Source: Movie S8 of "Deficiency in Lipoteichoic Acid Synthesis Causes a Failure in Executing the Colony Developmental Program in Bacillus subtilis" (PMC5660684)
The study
The authors follow B. subtilis colonies on solid medium from their first cells, in wild type and in mutants affecting the cell envelope, to learn which genes shape early colony construction.

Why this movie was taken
It follows a colony lacking lytE, which encodes a cell wall hydrolase. Cells carry PrrnE-gfp, so GFP (green) marks the cells; it is overlaid on a grey phase contrast (transmitted light) image. No red dead-cell stain is mentioned for this movie. The legend title says ΔlytE but its text names strain GM24 (ΔltaS, PrrnE-gfp); elsewhere the ΔlytE GFP strain is GM38, so the strain name is probably a slip. Single panel, confocal microscope, LB agar at 37°C, stated as one image every 15 min over 3 h. The frame count does not match this exactly. Scale not given.

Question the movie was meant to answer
How do the shape and extent of a colony without lytE change as it grows?

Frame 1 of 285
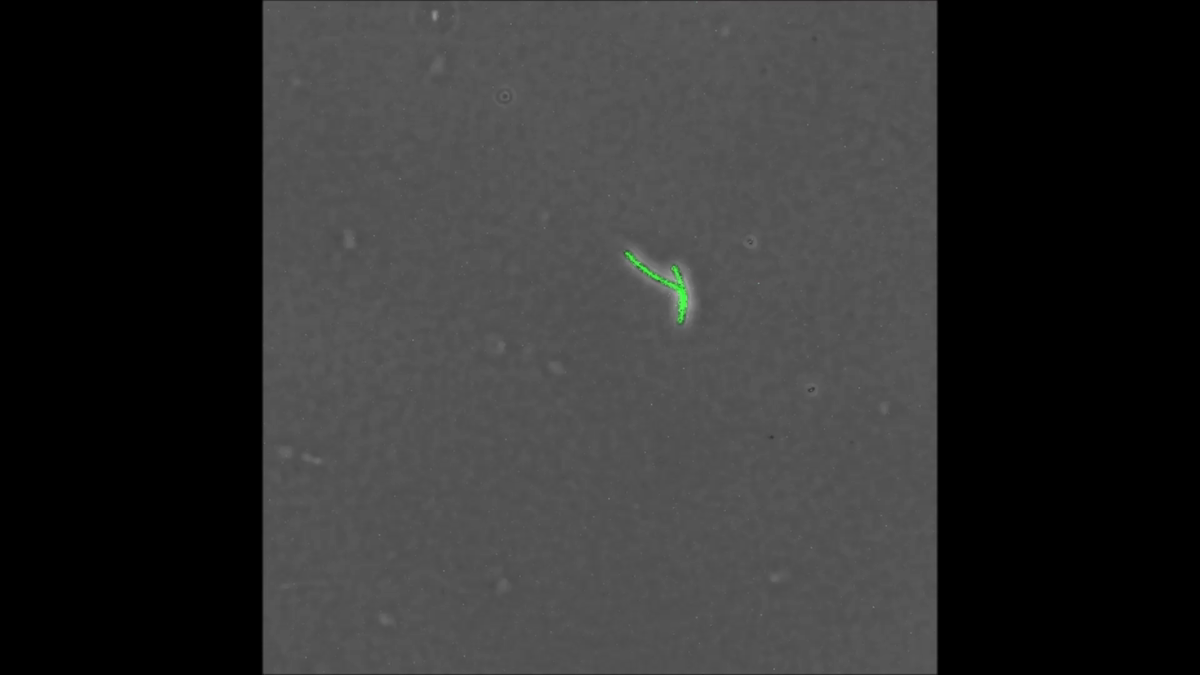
A Bacillus subtilis microcolony is starting from a few founder cells on nutrient agar. These rods grow by inserting peptidoglycan along their side walls while hydrolases cut old bonds so the wall can stretch. After division, hydrolases must also split the shared septal wall, or the daughters stay joined end to end as a chain. From other work, LytE, a DL-endopeptidase, serves both tasks: it shares the essential elongation role with CwlO and helps LytF and others separate daughters. Cells lacking only lytE therefore survive, but may stay linked longer. The movie tests how that loss shapes colony spread, since linked cells must push, bend and fold as chains rather than slide apart as single rods.

The founders are at the very first stage: two slender, gently curved filaments lie side by side along part of their length and splay apart at the other end, forming a Y. GFP from the rRNA promoter PrrnE fills them, showing that they have made protein, though one frame cannot show growth. Their length suggests short chains of unseparated cells, but no septa are resolved, so long single cells remain possible. The surrounding agar holds no other GFP-marked cells, so the colony will probably descend from this group alone.

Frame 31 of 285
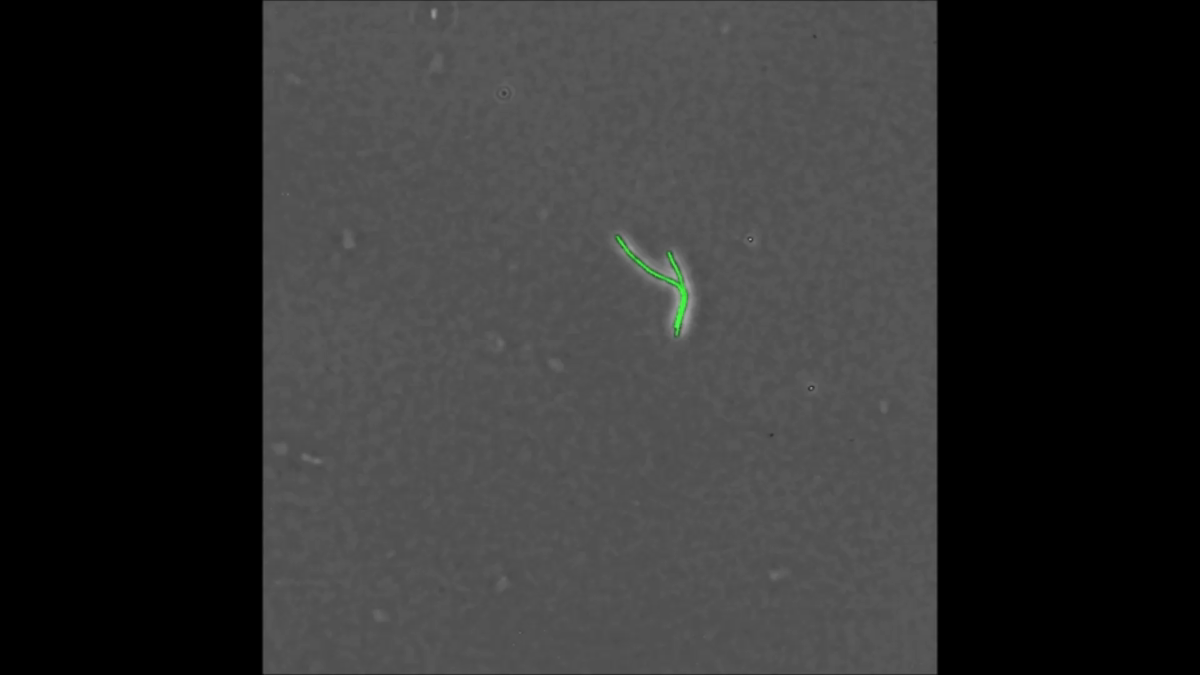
The founders are elongating without coming apart. Both filaments have lengthened at both ends, and their combined length is up by roughly 40%, while their width looks about the same. The junction of the Y has stayed nearly in place as the free arms and the paired stem extended away from it. This fits the known lateral-wall growth of B. subtilis, in which new peptidoglycan goes in along the cylinder, but the frames cannot show where material was inserted. Loss of LytE therefore has not blocked elongation; CwlO probably supplies the hydrolysis needed to let the wall stretch.

No filament has broken or shed a daughter, so growth is still going into length. The paired stem now angles at the junction, probably because side-by-side adhesion and drag on the agar resist pushing ends. Continued linkage suits a separation defect, but short chains are also common in growing wild-type cells, and septa remain unresolved. GFP now looks smoother, though low signal in the first image could explain its earlier speckle.

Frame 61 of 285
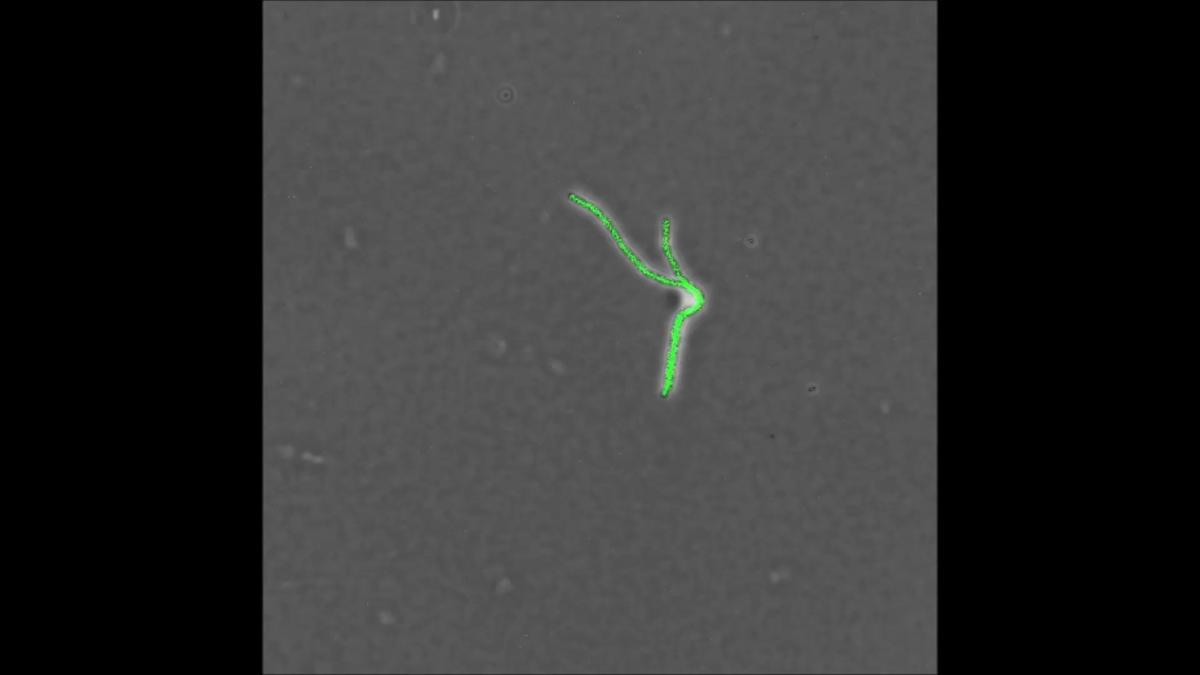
The paired filaments are now buckling as they grow. Their combined length has roughly doubled, and the paired stem has folded into a sharp elbow just beyond the Y junction while its far end pushed outward. Growth spread along a filament pushes on its middle from both sides; drag on agar probably resists that push until the cells bend sideways. Being held side by side probably makes the two strands fold together. The long arm has also become S-shaped. A bright and a dark patch inside the elbow may be trapped liquid or deformed agar; neither carries GFP, so they do not indicate new cells.

Neither filament has visibly broken at the bend, so the cells remain linked under strain, consistent with poor daughter separation but not proof of it. All this growth came in one recorded step, after which the picture is unchanged, probably a repeated image rather than a growth pause. GFP is grainy again, so its earlier smoothing was probably not biological.

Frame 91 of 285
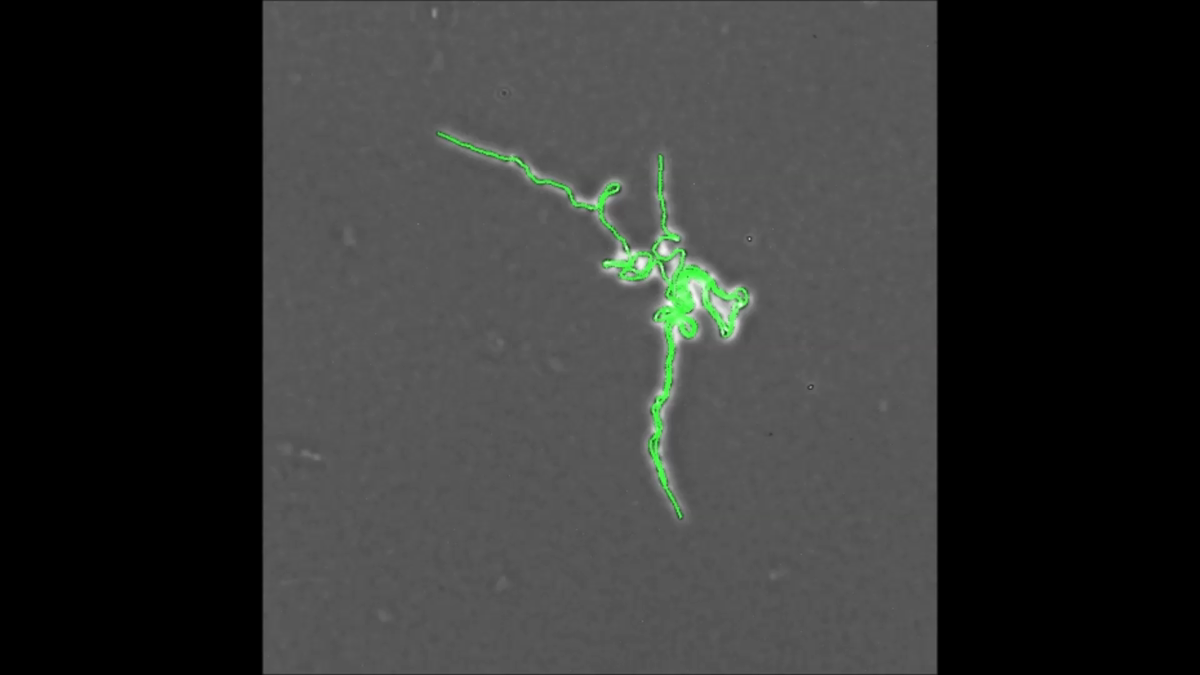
The linked filaments are now folding faster than they spread, as growth all along their length feeds cells into the middle. Their length has at least tripled, while the span between their outermost tips has only about doubled. The elbow first closed into a hairpin, then folded again into a branching tangle; the long arm kinked, then threw out its own loops, and the base of the short arm also waved and then looped. The end segments stay nearly straight and keep advancing, supporting the drag explanation: in other B. subtilis chains on agar, friction builds compression from the tip toward the middle and buckles the chain locally (PMC6533293).

The two strands of the hairpin folded together, as expected if they adhere, and they now partly separate or cross along the stem. One stem strand has outrun its partner, so the stem's end is now a single filament like the other two arms. No fragments have detached, though the tangle could hide breaks. Persistent linkage thus turns elongation into a folded core with a few long arms. The wild-type colony filmed in the same study also stays linked and folds into a core with three arms, so this layout is not peculiar to loss of LytE.

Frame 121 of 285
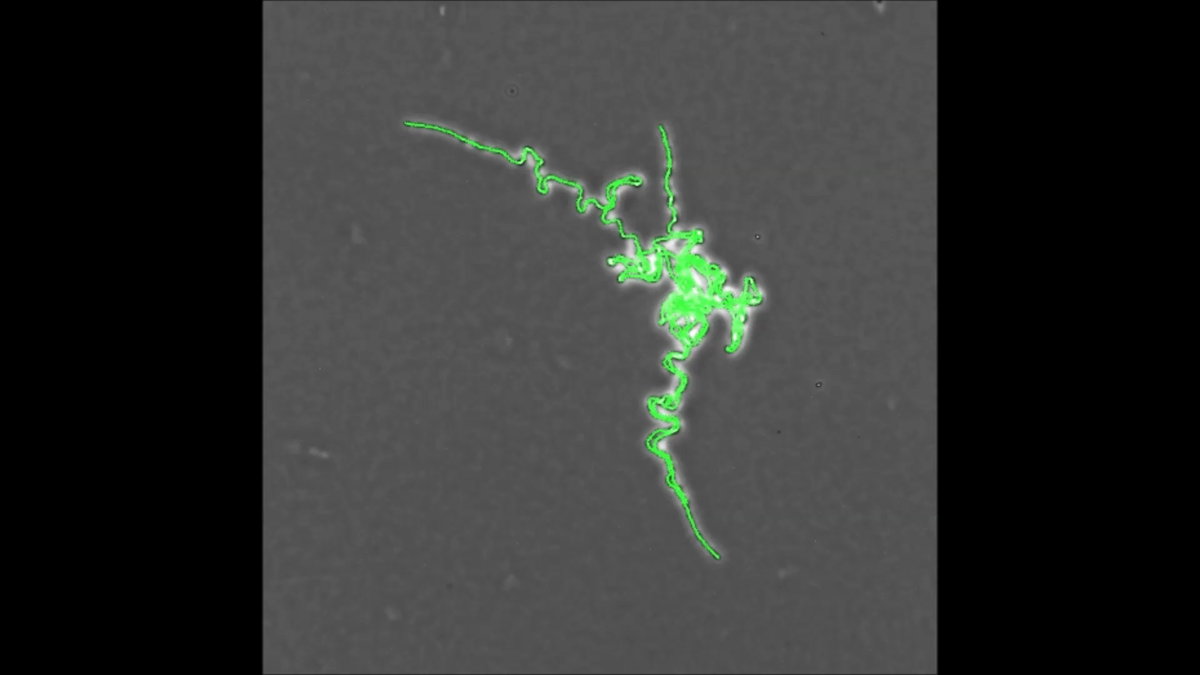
Buckling has spread outward from the folded core into the arms. The paired stem, nearly straight before, is now thrown into tight waves along most of its length, while its far end, where only one strand continues, remains smooth and has moved outward. The long arm repeats the pattern: shallow kinks have become sharp folds. This supports drag on distributed growth, because compression builds as each arm lengthens and existing bends probably take up the added length. The outermost tips are less than a fifth farther apart, though far more strand is packed between them.

The stem's two strands largely fold in step, and the open loop beside the core has collapsed into narrow projections. Adhesion or capillary pull could do this, but so could twist, which supercoils non-separating B. subtilis chains in other work. The core is filling in, though flat packing cannot be told from layering. The same three outer tips remain and no fragments are free, so linkage persists despite sharper bending.

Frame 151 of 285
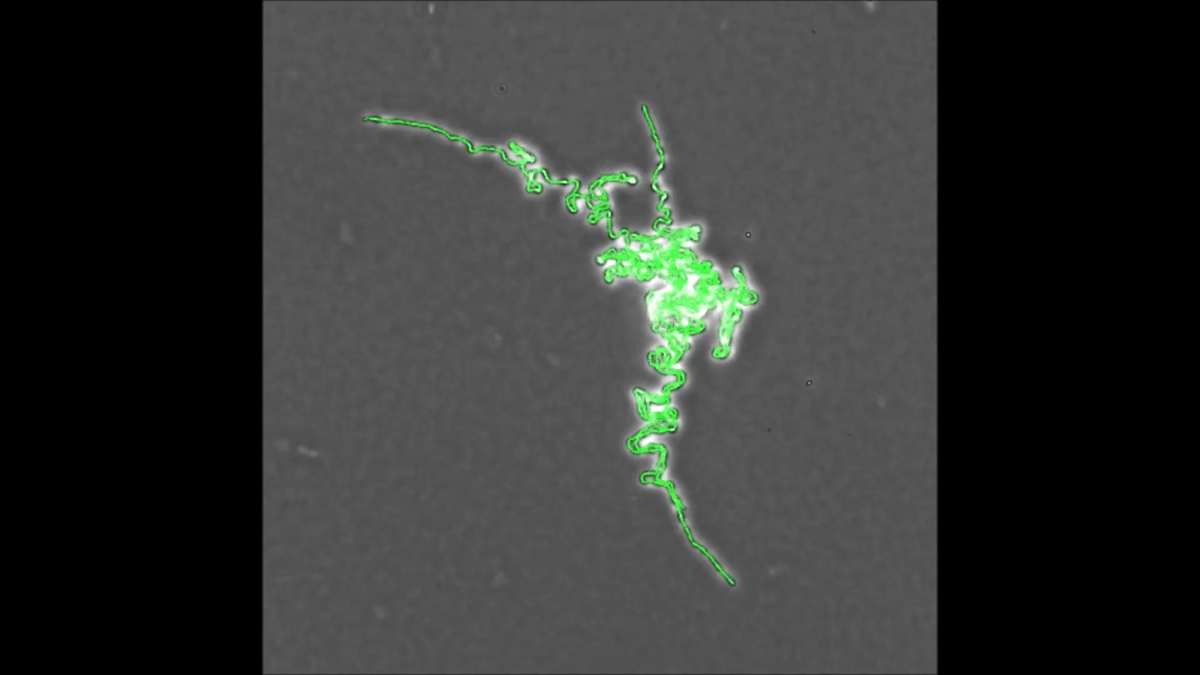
The colony is still storing most new growth as folds, and buckling has spread farther out along the short arm. This arm, already looped at its base, now bends tightly beyond the core while its outer half stays fairly straight, as expected if drag on the agar makes compression greatest far from a free end. Along the long arm, a sharp kink has closed into a pressed hairpin and weaker kinks have formed farther out. The stem's waves have tightened into loops, with a new hook nearer its tip. The outermost tips are only about 10% farther apart.

The long arm's finger-like side loop has barely advanced, while strand piles up at its base; adhesion or drag probably pins its far end. Growing folds have closed most gaps in the core. Its bright surroundings and blurred GFP suggest layering, though trapped liquid or focus could contribute; neither shows cell death. No fragments are free, so persistent linkage still channels growth into folding. The change again came in one recorded step.

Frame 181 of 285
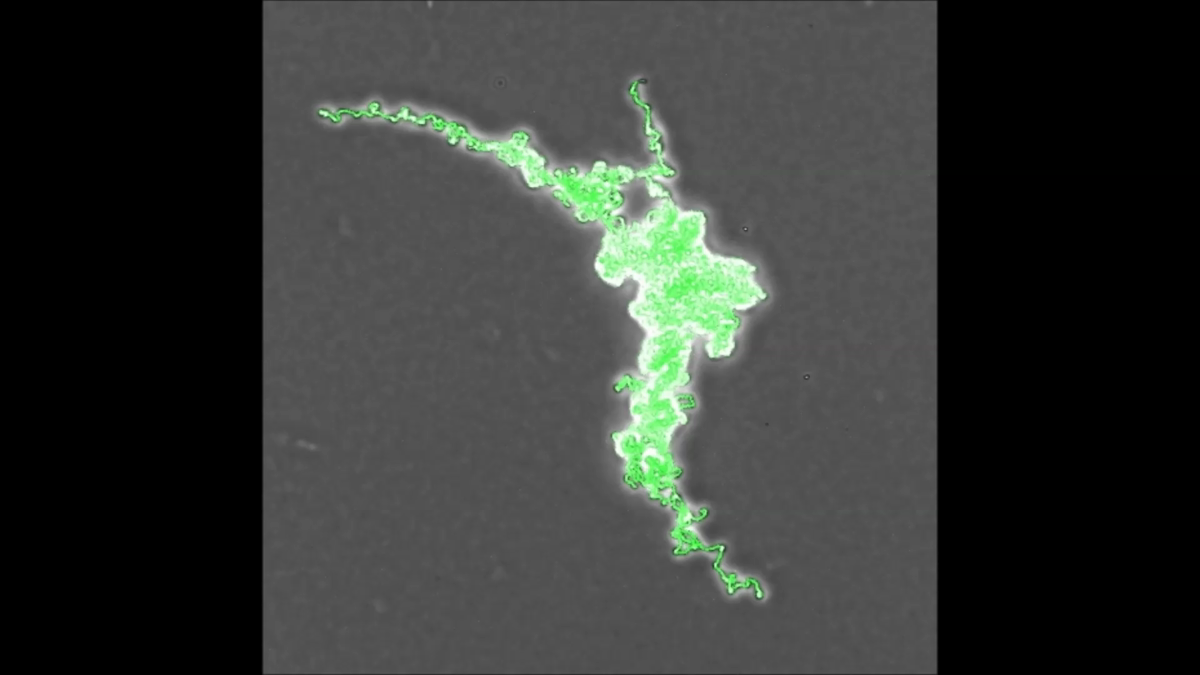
The colony's arms have stopped extending just as buckling reaches their tips. In the first recorded step the outermost tips still moved apart by about 9%, while fine waves ran along the long arm to its tip and the other two ends began to bend. In the second step they moved apart by only 1%, as all three ends curled. In the companion movie with tip-marked cells, those cells carry the arm outward, so bent tips probably turn the same growth sideways. Low compression near free ends cannot be the whole story: stronger adhesion to the agar or accumulated twist may make shorter lengths buckle, or slower tip growth may come first.

The linked cells also packed their folds into a compact mass. The core's gaps closed in the first step, its lobes broadened in the second, and the stem's waves merged into a thick, lumpy cord. GFP is patchy and close to the display's ceiling, so it cannot show whether strands are stacking. The short arm's hooked end is dark and nearly without GFP. Dead arm tips in the companion ΔltaS movie, where propidium iodide marks cell death, look similar, but this movie has no such stain. The long arm's side loop now meets the bent short arm, enclosing a patch of bare agar. No fragments are free, but breaks inside the mass would be hidden.

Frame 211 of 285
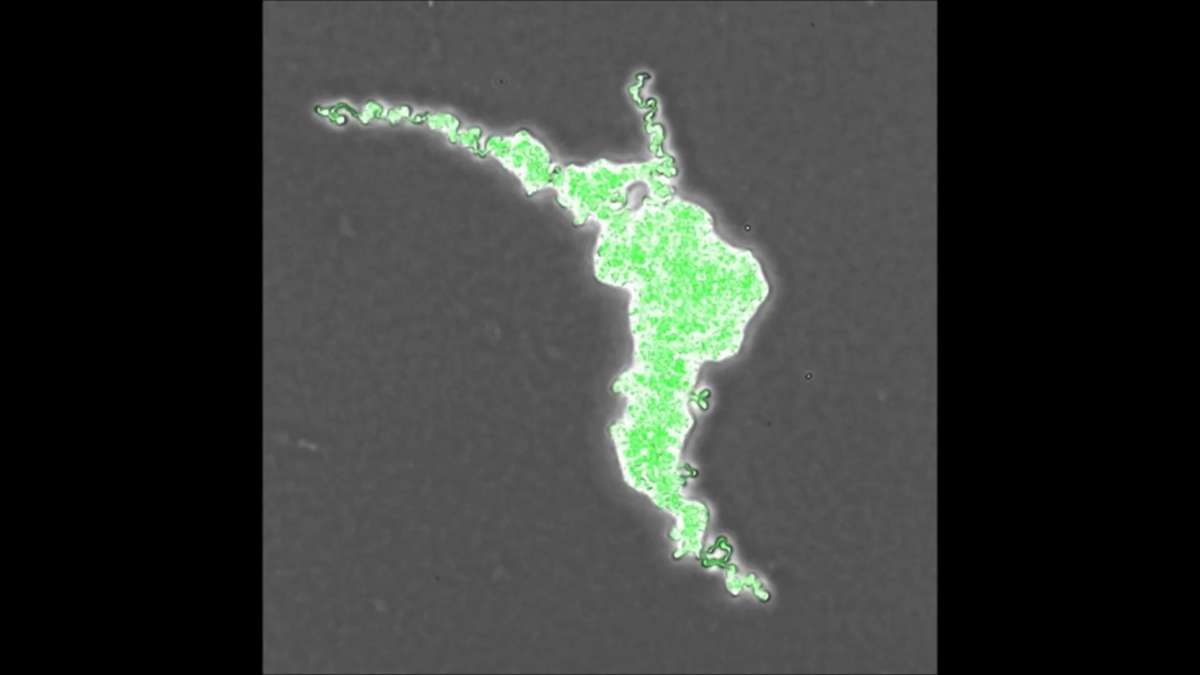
The linked cells are now filling the bays between their folds, so the lobed core is becoming a rounded mass. Its deep notches have filled and its outer lobes have merged, while the stem has turned from a lumpy cord into a broad, nearly solid band. The outermost tips have moved apart by less than 1%, so arm extension remains stalled, and the covered area grows by only about 13%. That is the smallest gain so far, so cells are either growing more slowly or beginning to pile up. Growth probably pushes folds into the nearest open space, while adhesion or a liquid film pulls the edge smooth. Chains breaking into shorter, more mobile pieces inside could also smooth it, but cell ends cannot be resolved there.

Folding continues in the arms: the long arm now carries compact clumps joined by thin spans, and a side loop on the stem has become a three-lobed projection. The enclosed bare patch is shrinking. The short arm's end is still dark with little GFP. No fragments are free, consistent with persistent linkage.

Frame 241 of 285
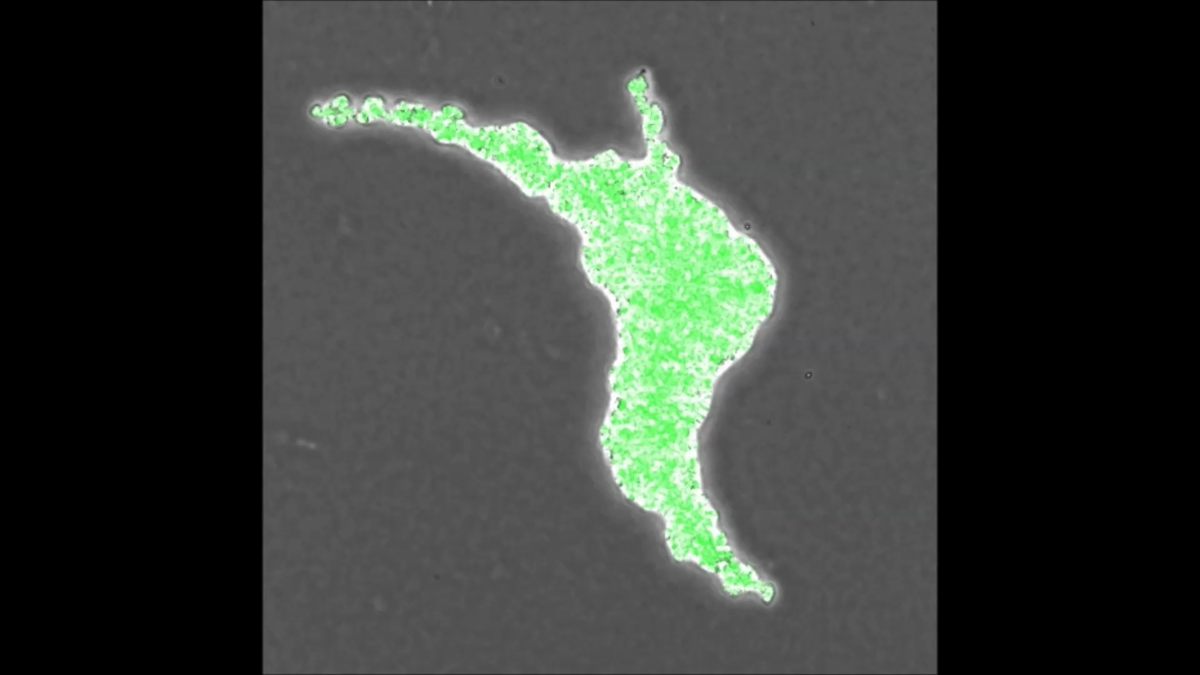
The folded chains are merging into one continuous sheet, and the colony now widens by pushing its whole edge outward. The stem and core have joined into a single broad band, the bare patch beside the short arm has closed, and the stem's side loops, including the three-lobed one, have been overtaken by its advancing flank. The covered area is up by about a third, yet the outermost tips have moved apart by only about 1%, so growth goes into widening and filling concave gaps. Crowded cells probably push toward the nearest free agar, while adhesion and a liquid film smooth the border. The wild-type arms in the companion movie are still lengthening at its end, so the stalled arms, rather than the folding, set this colony apart.

The thin arms lag by one stage: their strands have balled into clumps, and the long arm's inner clumps have fused. From edge to midline of the core and stem, GFP strengthens relative to transmitted light, which itself dims, as expected if cells are stacking there, though thickness was not measured. Fine stripes across the stem's edge may be cells aligned outward. Individual chains are no longer traceable, so persistent linkage inside can no longer be checked, though no cells have dispersed. The change again came in one recorded step.

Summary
A *B. subtilis* colony lacking lytE grew as linked filaments whose growth turned from lengthening to folding, then to widening. The movie holds eleven different images, and nothing changes after frame 226; at the stated 15 min per image it covers about 150 min, with no clock shown. Side-wall growth, probably supported by CwlO, tripled filament length by frame 61 (third image, about 30 min), so loss of lytE did not stop elongation. Length rose 1.4-fold and then 2.2-fold in those two steps, so the interval may be uneven or longer than stated, and no exact doubling time can be given. By frame 121 (about 75 min) the middle was a folded core with wavy arms, as expected if growth all along a filament meets drag from the agar. By frame 181 (about 120 min) the tips had buckled, the arms had stopped extending and the folds had packed into a compact mass. By frame 241 (about 150 min) the core and stem formed one smooth-edged sheet, with arms of clumped cells. No fragments detached, which suits poor daughter separation but is also seen in wild type; septa were never resolved and breaks inside the mass could be hidden.

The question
The colony without lytE grows from a Y of filaments into a long, irregular, three-armed sheet, and does not become round. Its extent rises early and then stalls: the outermost tips move about six times farther apart by frame 121, nearly reach their final separation by frame 165, and gain less than 3% after that. Covered area still grows about 1.5-fold from frame 181 to 241 as concave bays fill and the edge widens. The movie answers the descriptive question clearly, best in frames 61, 121, 165, 181 and 241. In the wild-type movie of the same study (Movie S2), linked chains also make a Y and a folded core, but the arms stay thin with largely straight ends and still extend by 9% in the last step, to 14 times the starting span, against about 7 times here. Failed arm extension is therefore the likely lytE effect. That is one colony of each strain, with different imaging, starting size and intervals, no complemented strain, and an inconsistent strain label.

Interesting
1. The founders' layout persists: the Y's three arms still set the colony outline at frame 241, although the notches fill. Chain linkage may preserve early geometry; wild type keeps its Y too. I am confident of the persistence, not the cause. Test: compare many wild-type, ΔlytE and ΔlytF colonies with matched founders, using membrane dye to show septa.

2. The tips stay straight through frame 151, begin to buckle by frame 165 while still advancing, and are curled by frame 181, when extension has stopped. In the companion movie with marked tip cells, those cells carry the arm outward, so buckling there could end extension; slower tip growth could equally come first. Stronger adhesion, a drying film or accumulated twist could make the tips buckle. I am confident of the timing and unsure of the mechanism. Test: mark tip cells in ΔlytE, vary agar stiffness and moisture, and cut chains with a laser to release stress.

3. The short arm's end stays dark with little GFP in the last three images (frames 181, 211 and 241). Dead, propidium iodide-positive arm tips in the ΔltaS movie (Movie S4) look similar, and neighbouring cells are nearly in focus, so a dead or leaking end cell is plausible. Confidence is low to moderate, because it is one tip without a stain. Test: propidium iodide with z-stacks, asking whether end cells die more often than interior ones.

